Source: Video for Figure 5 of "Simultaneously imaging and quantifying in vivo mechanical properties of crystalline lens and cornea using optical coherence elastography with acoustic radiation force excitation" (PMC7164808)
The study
The authors build an optical coherence tomography (OCT) system that pushes eye tissue with focused ultrasound and detects the tissue's motion, to assess the elasticity of the cornea and lens in rabbits.

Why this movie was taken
It is the test of imaging both tissues together in a living, anaesthetised New Zealand white rabbit (about 5 kg). The eye is proptosed and immersed in saline; a 4.5 MHz transducer, roughly orthogonal to the OCT scan lens, delivers a 200 µs push. This is a single-panel, cross-sectional Doppler OCT view covering cornea and lens; the upper band is presumably the cornea and the lower curved surface the lens (unlabelled). Colour reports local axial displacement from the OCT phase change; there is no fluorescent marker, and the colour scale is not given. By the described protocol, positions are scanned one after another, with the push repeated at each, to make the time series. Printed clock: 0.00 to 2.00 ms, 101 frames, so about 0.02 ms apart; its exact zero relative to the push is unsure. Scale not given.

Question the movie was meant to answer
How does displacement in the cornea and in the lens vary with position and time around the ultrasound push, and do the two tissues differ?

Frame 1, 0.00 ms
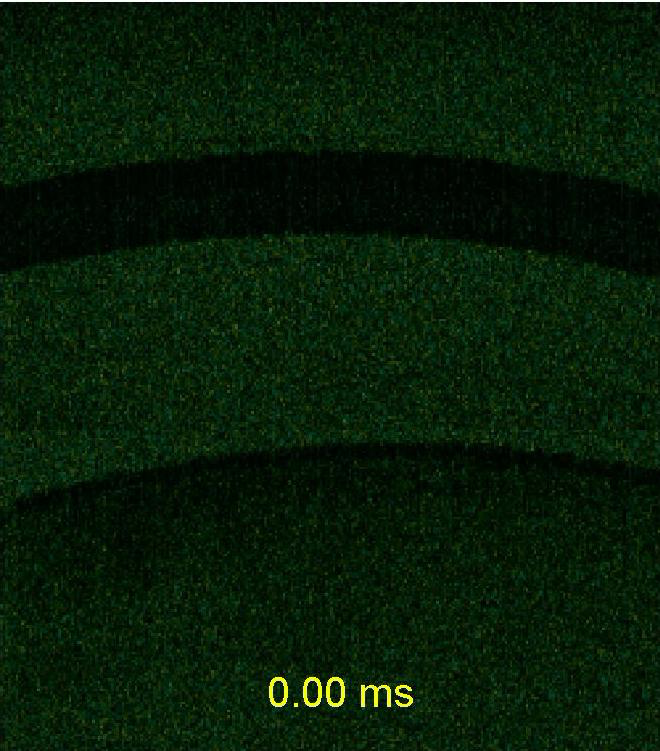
The cornea and lens are both at rest, before any visible response to the push. The cornea is the upper arched band: by its known structure, mostly stroma, with layered collagen fibrils in a hydrated proteoglycan matrix that resists bending under eye pressure while staying clear. Below it lies the aqueous-filled anterior chamber, then the curved front of the lens, where an elastic collagen IV-rich capsule encloses an epithelium and tightly packed, crystallin-filled fibre cells. Together the two tissues focus light, and their stiffness governs corneal shape and, in accommodating eyes, how readily the lens changes form; rabbits accommodate little.

The ultrasound pulse will test that stiffness by displacing tissue briefly. Elastic restoring forces, inertia and viscous loss should then set how far each tissue moves, how fast the disturbance spreads and how it recovers.

For now the cornea is almost uniformly dark through its thickness, with only faint streaks, so its collagen layers show no organised axial motion. A thin dark rim marks a similarly quiet anterior lens. The grain in the saline and aqueous is probably phase noise from weakly scattering fluid, not flow; deeper lens fades into similar noise, so its motion there cannot be judged well.

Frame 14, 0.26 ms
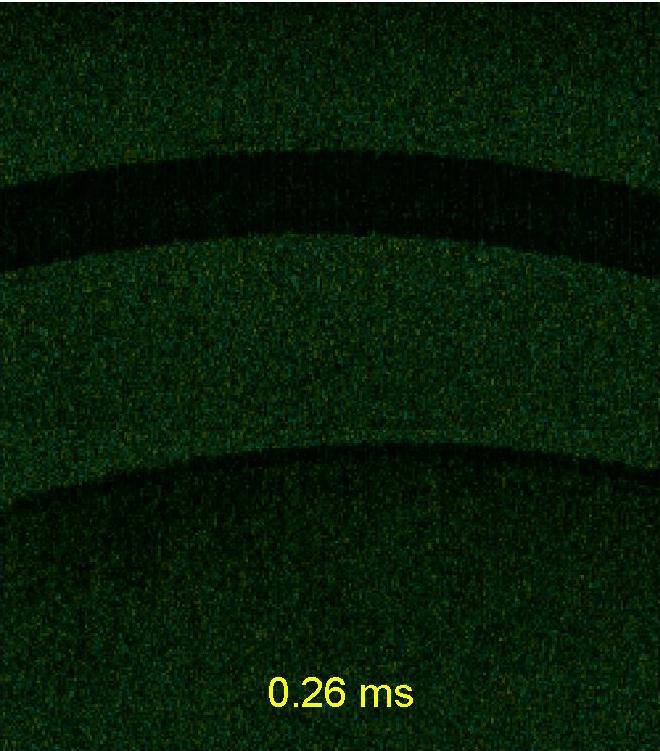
The cornea and lens stay at rest: across this quarter-millisecond neither develops axial motion above the frame-to-frame flicker. The corneal stroma remains dark through its full thickness and the anterior lens rim keeps its quiet outline, while the grain in the saline and aqueous reshuffles without any drift or front, which supports the earlier reading of phase noise rather than flow.

This interval is longer than the 200 µs push, and a soft, hydrated tissue would normally start moving during the push itself. The clock therefore probably starts before the ultrasound fires; a displacement still too small to detect is less likely but cannot be excluded. The living eye also pulses and shifts with heartbeat and breathing, but those movements take hundreds of milliseconds, so they should add little to each sub-millisecond record. The stillness gives a baseline against which a later, localised response could be attributed to the push.

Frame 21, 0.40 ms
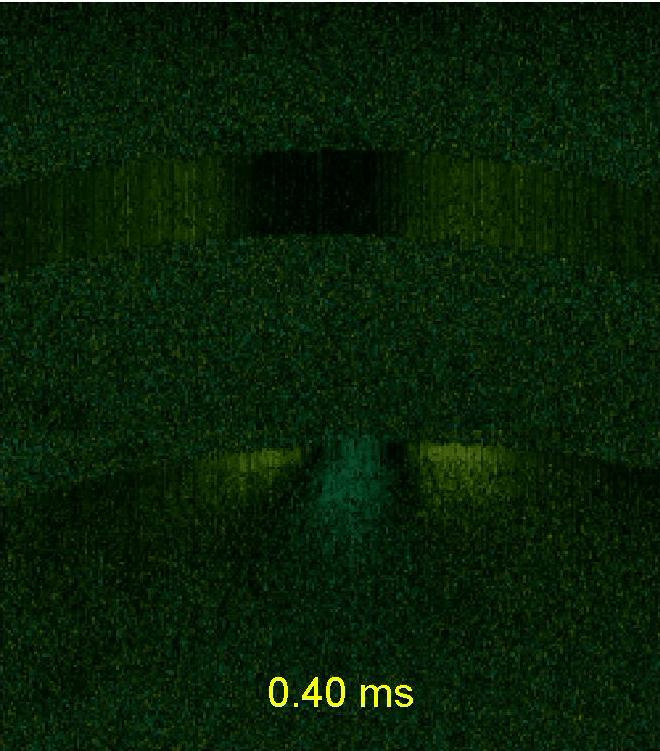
The push reaches the eye, and both tissues begin to move. Cornea and lens stay quiet through 0.32 ms, show faint organised motion by 0.36 ms and strengthen steadily to 0.40 ms, which supports a clock that starts before the ultrasound fires.

The anterior lens responds locally: a central plume, extending inward from the surface, moves with one axial sign, while shallow shoulders on either side move with the other. The plume probably marks the ultrasound focus; because lens tissue is nearly incompressible, fibres pushed there may displace their neighbours the opposite way under the capsule.

The cornea behaves differently. Its flanks move with the same sign as the lens shoulders, across the full thickness, while its centre stays near zero, perhaps because opposing forces cancel there. The motion starts in two paracentral zones, one on each side, by 0.36 ms; the periphery joins at 0.38 ms and is still weaker at 0.40 ms. This paracentral lead suggests a bending wave already setting off outward, although pressure coupling or whole-cornea motion may add to it. Without a colour scale, inward and outward cannot be assigned.

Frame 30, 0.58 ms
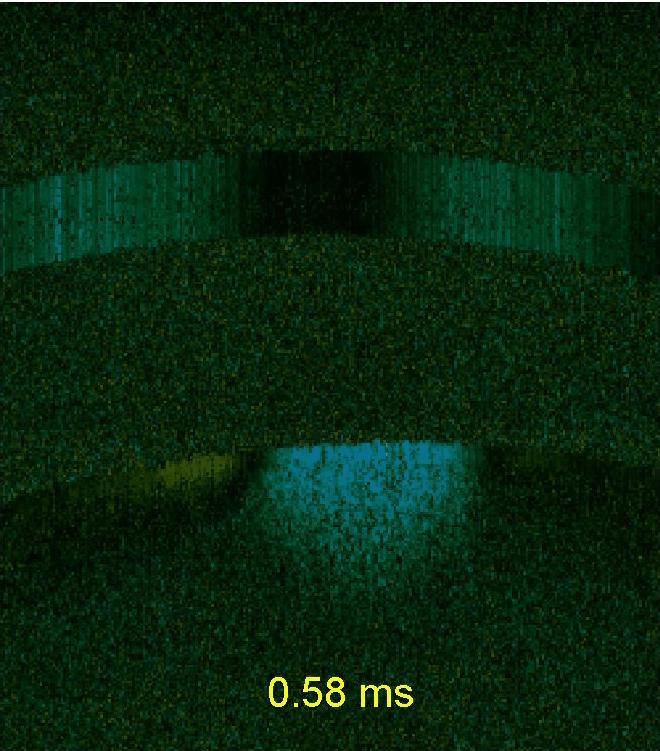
The lens carries the disturbance sideways as a shear or surface wave, while the cornea sends its first swing outward and then reverses. The lens plume widens steadily, mostly near the surface, to about three and a half times its 0.40 ms width by 0.58 ms. Capsule and cortical fibres probably drag their neighbours along by elastic coupling. Opposite-sign specks at 0.50 to 0.54 ms are probably phase wrapping, so the focus was still strengthening when the display hit its limit. If motion began near 0.34 ms, the 200 µs push ends around 0.54 ms; a spill of lens signal into the aqueous, cut off along a straight line and so probably from image processing, vanishes then too. Later spreading is probably driven by stored elastic energy and inertia. The opposite-moving shoulders retreat and fade, sooner on one side, perhaps because the push or the stiffness is uneven.

The corneal flanks keep strengthening after 0.40 ms, peaking paracentrally by about 0.42 ms and at the periphery at 0.46 to 0.48 ms. They then reverse in the same order, paracentrally near 0.48 to 0.50 ms and at the far edges near 0.54 to 0.56 ms, taking the plume's sign. This outward order on both sides supports a travelling bending wave. The centre still moves little. If the signal is frame-to-frame phase change, this reversal marks changed direction of motion, not crossing of the rest position.

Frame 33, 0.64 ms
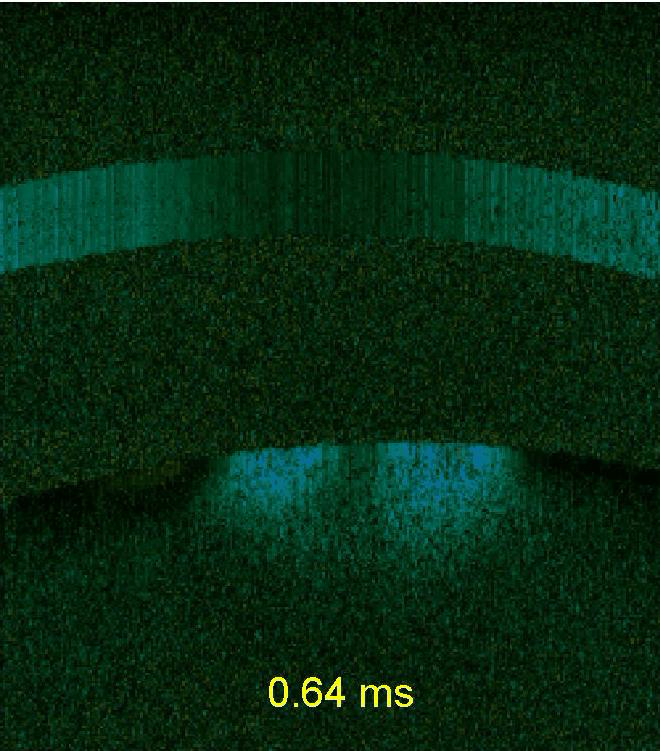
The lens now sends the disturbance outward as two separate wave lobes while its centre quiets. From 0.60 to 0.64 ms the middle of the plume dims to little more than half the lobes' strength, and the strong motion moves into flanking lobes whose outer edges keep advancing under the capsule as the opposite-moving shoulders nearly vanish. With the push probably over, elastic coupling and inertia carry motion into neighbouring fibres while restoring stress brakes the focus. If the signal is frame-to-frame phase change, the centre is slowing toward turnaround; if cumulative displacement, it is returning toward rest. The lobes differ in depth, again suggesting uneven push or stiffness.

The cornea's motion strengthens toward both peripheries, and its centre finally joins weakly with the same sign, uniformly through the stroma. That late start fits the earlier cancellation idea, or whole-cornea recoil. Its leading edge left the field about three to four times faster than the lens edges moved, probably reflecting stiffer, plate-guided collagen, although some near-synchronous whole-cornea motion would also make it look fast.

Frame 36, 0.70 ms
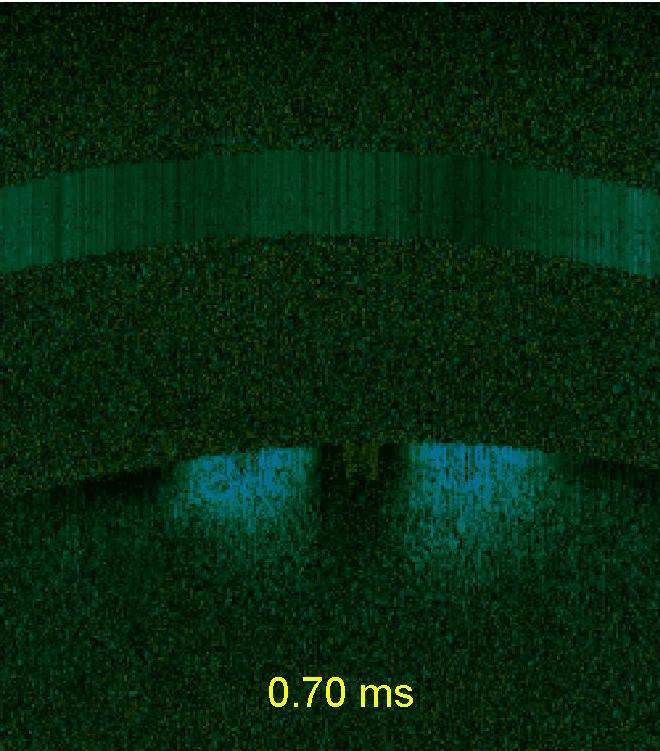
The lens centre now reverses. Its remaining motion falls to near zero by 0.68 ms, and by 0.70 ms a small shallow patch at the focus carries the opposite sign, while deeper fibres there are still near zero. If the signal is frame-to-frame phase change, the focus has turned round and is recoiling; if cumulative displacement, it has overshot rest. Restoring stress from the stretched capsule and sheared cortical fibres probably drives this, perhaps acting first near the surface, although deeper signal is also weaker.

The two lobes separate further, and both their inner and outer edges move away from the focus, which strengthens the travelling-wave reading. One lobe's outer edge advances farther than the other's, consistent with uneven push or stiffness.

The cornea slows, but unevenly. Its peripheral motion wanes yet stays strongest at the far edge, while the centre peaks only near 0.68 ms, after both flanks, and the paracentral zones between them are weakest. All of it keeps the same sign. Outgoing bending waves are probably leaving the field while a later whole-cornea recoil adds to the centre, although a phase-reference offset could look similar.

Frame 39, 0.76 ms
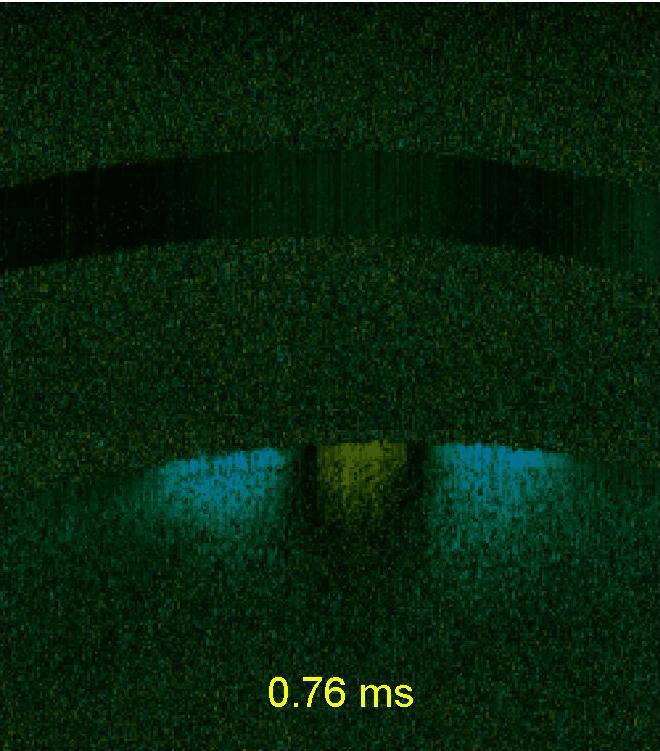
The lens focus is now in full recoil, and the reversal spreads both sideways and inward. The small shallow patch at 0.70 ms grows steadily until, by 0.76 ms, it fills most of the gap between the lobes and reaches well into the cortex, though not as deep as they do. This supports restoring stress acting first near the surface, although weak deep signal could still exaggerate that order. Narrow still zones separate the recoil from the lobes, as expected where a travelling wave changes sign. Both lobes keep moving outward under the capsule, and the previously quiet lens surface just ahead of them begins to move weakly with the same sign.

The cornea nearly stops. Its motion falls through the full stroma, reaching near zero across one flank and paracentrally on the other, while weak motion lingers at the centre and one far edge. Cornea quiets as peripheral lens starts, so a shared phase offset cannot alone explain both. The stillness sweeps across different parts of the shell at different moments, which fits a turning point in its swing at least as well as settling; one frame cannot separate them.

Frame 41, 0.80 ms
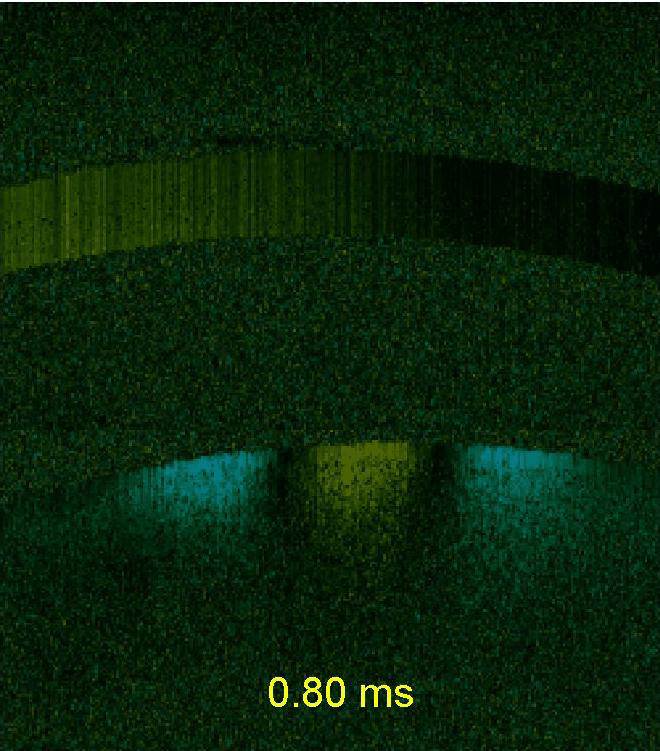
The cornea reverses a second time, so its near-stillness at 0.76 ms was a turning point rather than rest. By 0.78 ms the flank that quieted first moves with the sign of the lens recoil. By 0.80 ms this motion has strengthened and crossed the centre through the full stroma, fading toward the other flank, which is still near zero. A disturbance returning from one limbus could produce this one-sided sweep, as could a slight rocking of the whole cornea under eye pressure; the frames do not separate them. Its reach across half the cornea in 0.04 ms far outpaces the lens waves.

In the lens, the focal recoil extends deeper into the cortex and widens by about a third at the surface. The lobes keep travelling outward and weaken, so the still zones shift outward too. Geometric spreading and viscous loss probably drain them, though opposite bulk eye motion could subtract some signal.

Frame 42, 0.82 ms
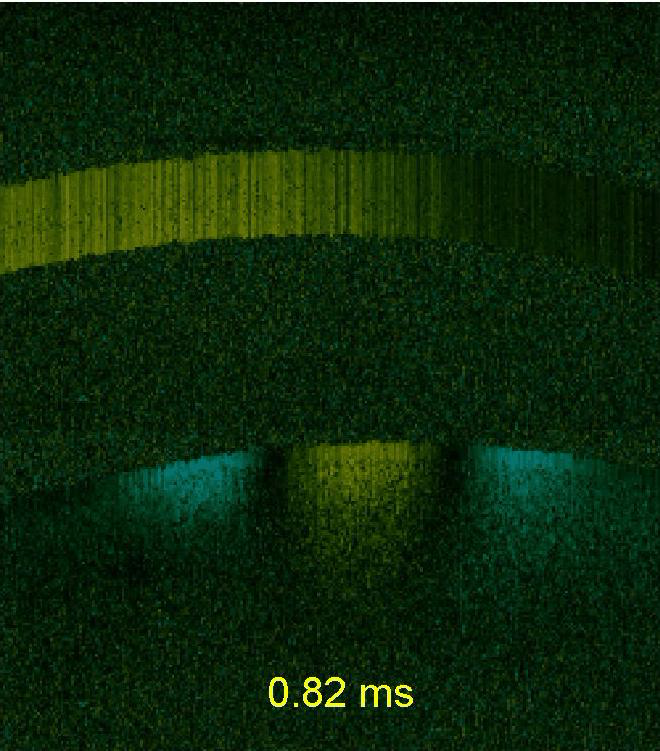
The cornea's second reversal gathers strength and keeps crossing the tissue. Motion on the leading flank grows, the centre nearly catches up to form a broad plateau, and the other flank starts to move faintly, leaving only its far edge near zero. Because that still point shifts outward, rocking about a fixed pivot now fits less well than a sweep from one side, though rocking combined with whole-cornea recoil could look the same. The stroma moves evenly through its depth, as a thin, collagen-stiffened shell should; the fine vertical streaks probably reflect separate pushes at each scan position, not lamellae.

In the lens, the focal recoil widens under the capsule. The still zones and the lobes' inner edges move outward on both sides, while the outer edges barely advance, so the lobes narrow as they fade. Both lobes dim by roughly a fifth, only slightly more under the leading corneal flank, although the cornea there gains far more motion than on the other side. Spreading and viscous loss therefore probably dominate, with room for only a small shared eye motion.

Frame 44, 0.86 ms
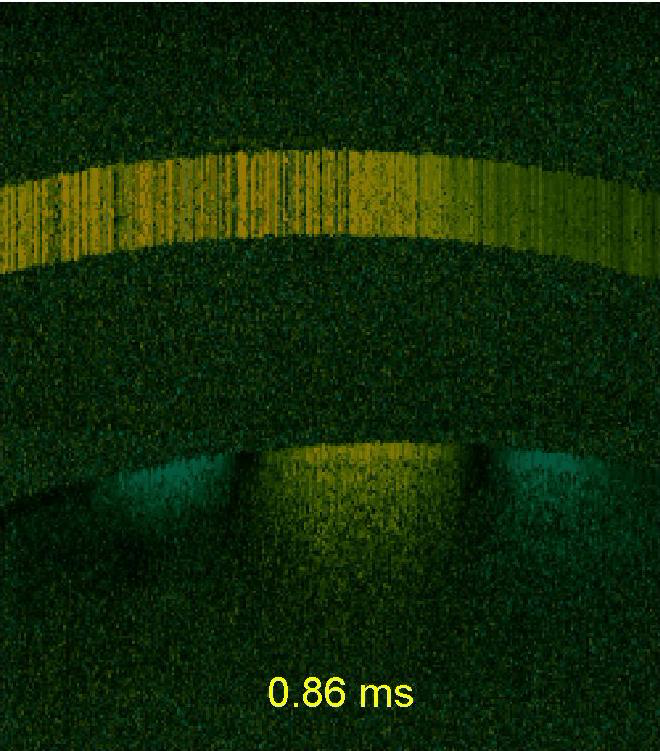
The cornea is now recoiling across its full visible width, with one flank still leading. Motion builds on the leading flank and centre, and by 0.86 ms even the opposite far edge, nearly still at 0.82 ms, moves the same way. No fixed pivot remains in view, so a one-sided sweep or whole-cornea recoil with uneven timing fits better than rocking alone. The stroma still moves together through its depth. Sharper streaks on the leading flank probably reflect variation between repeated pushes, or phase wrapping if the signal is near its limit.

The lens recoil widens by roughly a third near the surface and reaches somewhat deeper. The still zones shift outward by similar amounts on both sides, suggesting comparable wave speeds in the two directions here. Both lobes fade to about half their 0.82 ms strength while their outer edges advance slightly, consistent with spreading and viscous loss. The fading coincides with corneal strengthening, so some shared motion may subtract from the lobes, but their similar fading matches the uneven corneal gain poorly.

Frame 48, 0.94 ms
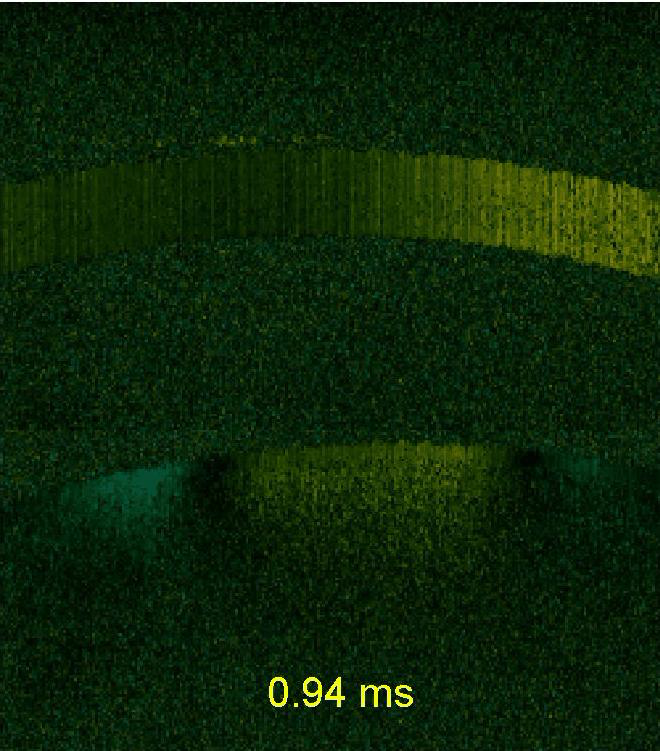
The cornea's recoil passes its peak on the leading flank and moves on to the other. That flank and the centre peak near 0.88 ms, where a few opposite-sign streaks, mostly central, probably mark phase wrapping, then fall to a weak remnant by 0.94 ms while the far flank strengthens. The one-sided sweep gains support over uniform recoil, though the paracentral stroma quiets before the leading edge of the field, so it is not one simple front.

The lens recoil keeps widening under the capsule but weakens, as expected if viscous loss and outward spreading drain the focus. The still zone beneath the later-moving corneal flank shifts farther out than its partner. The lobe there nearly vanishes, while the other advances, dims until about 0.88 ms and then brightens again beneath the quieting cornea. Pure damping would not restore a lobe, so a shared ocular or fluid-coupled motion probably adds to the lens signal. Moving the cornea between saline and aqueous of similar refractive index should alter the optical path little. Lobe strength alone therefore cannot measure lens damping.

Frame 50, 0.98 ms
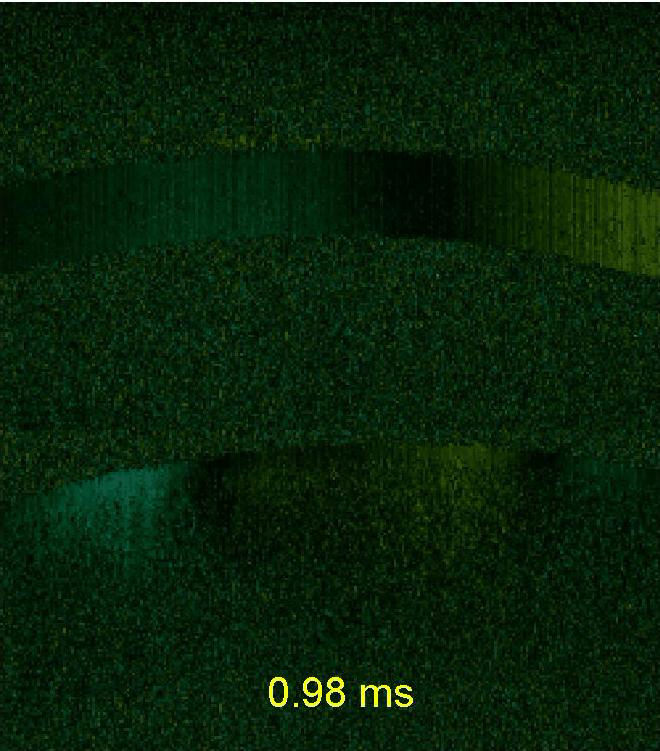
The cornea reverses a third time, and again one flank leads. By 0.96 ms the leading flank and centre are almost still; by 0.98 ms the paracentral and central stroma move weakly the other way, through full thickness, while the far flank weakens but keeps its earlier sign. A still zone now lies between them. The leading side has reversed near 0.52, 0.76 and 0.96 ms, so the cornea is probably ringing, with collagen tension and eye pressure as the restoring force, or receiving repeated reflections from the limbus.

The lens focus has reversed only once, which suggests a slower, softer response. Its recoil now fades unevenly, most at the centre and beneath the newly reversed cornea, leaving a patch toward the far flank. The lobe on the leading side stays strong and advances, while its inner still zone stalls. Motion shared with the cornea would push all three changes the right way, so still-zone positions are an insecure guide to wave speed here; but the cornea moves only weakly yet, so the recoil's collapse is probably mostly the lens's own slowing.

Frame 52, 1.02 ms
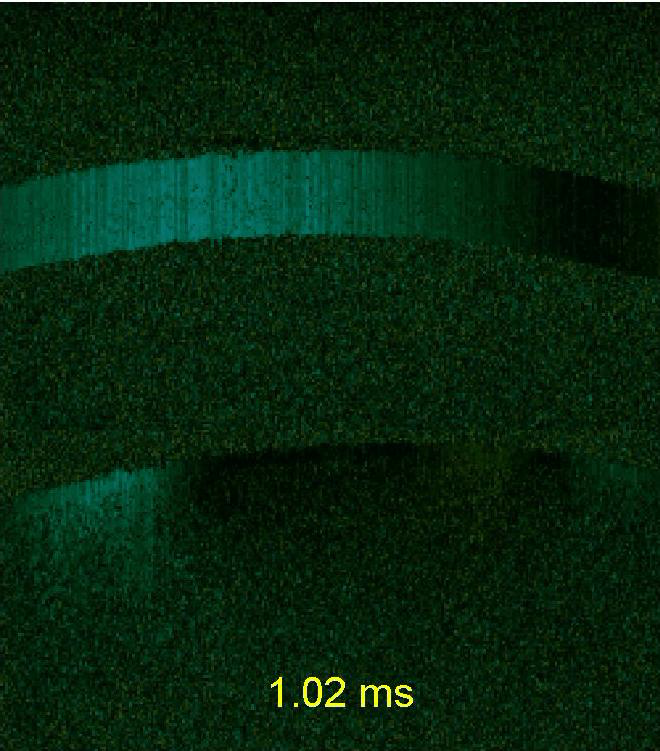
The cornea drives its third reversal across nearly its whole visible width. Motion grows strongly through the full stroma, greatest paracentrally on the leading flank and at the centre, while the still zone crosses about a quarter of the field in 0.04 ms, leaving the far flank almost motionless. This repeats the earlier one-sided order, supporting a travelling bending wave or uneven ringing in the pressurised collagen shell.

The lens focus instead comes nearly to a stop: its recoil fades to zero centrally, with only a faint patch toward the far flank. The leading-side lobe moves outward, reaches deeper and brightens by roughly a quarter, probably as a slower wave in softer cortex with some help from shared motion, since the cornea above takes the same sign. The lens centre, however, stays near zero beneath strongly moving cornea, so any motion or phase offset common to both tissues must be small there. That fits the optics: saline and aqueous have similar refractive indices, so a cornea moving as a whole should alter the optical path little.

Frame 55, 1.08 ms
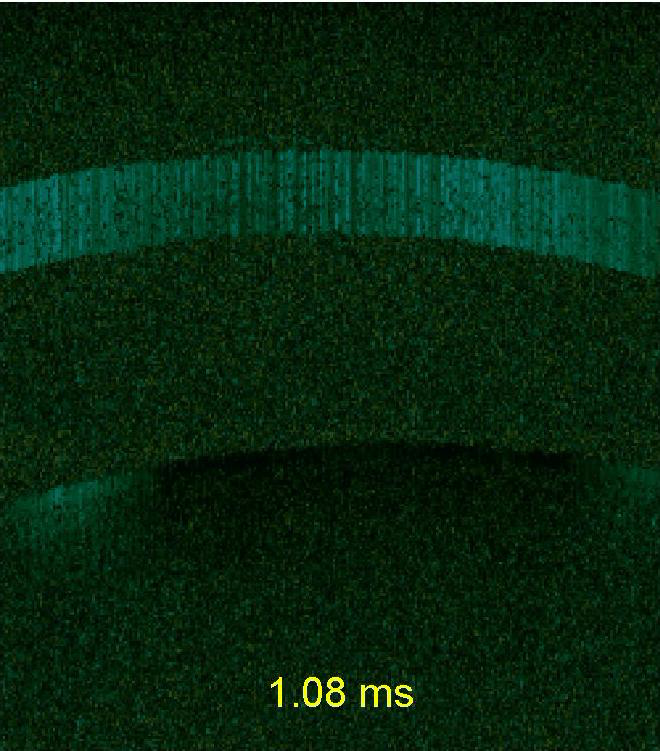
The cornea carries its third reversal to the far flank, while the lens centre goes quiet. The far edge, still at 1.02 ms, moves with the rest by 1.06 ms, through full stromal thickness. By 1.08 ms the paracentral cornea on the leading side and the centre weaken, leaving stronger motion at the leading extreme and on the far flank. Motion that was greatest paracentrally at 1.02 ms has therefore spread both ways, so a limbus-to-limbus sweep looks too simple; a bending wave from an off-centre region, or a mixture of corneal vibration modes, fits better. Sharp central streaks keep the cornea's sign, so they probably reflect differences between repeated pushes rather than phase wrapping.

The lens loses its last recoil patch by 1.06 ms, and a broad, near-zero zone spans its anterior surface even while the whole cornea moves strongly. It takes at most a faint tint of the cornea's sign, around a tenth of the corneal brightness, so shared motion or offset is small. The leading-side lobe fades, deep cortex first, and retreats outward, probably through viscous loss and spreading. This stillness could be damping or another turning point.

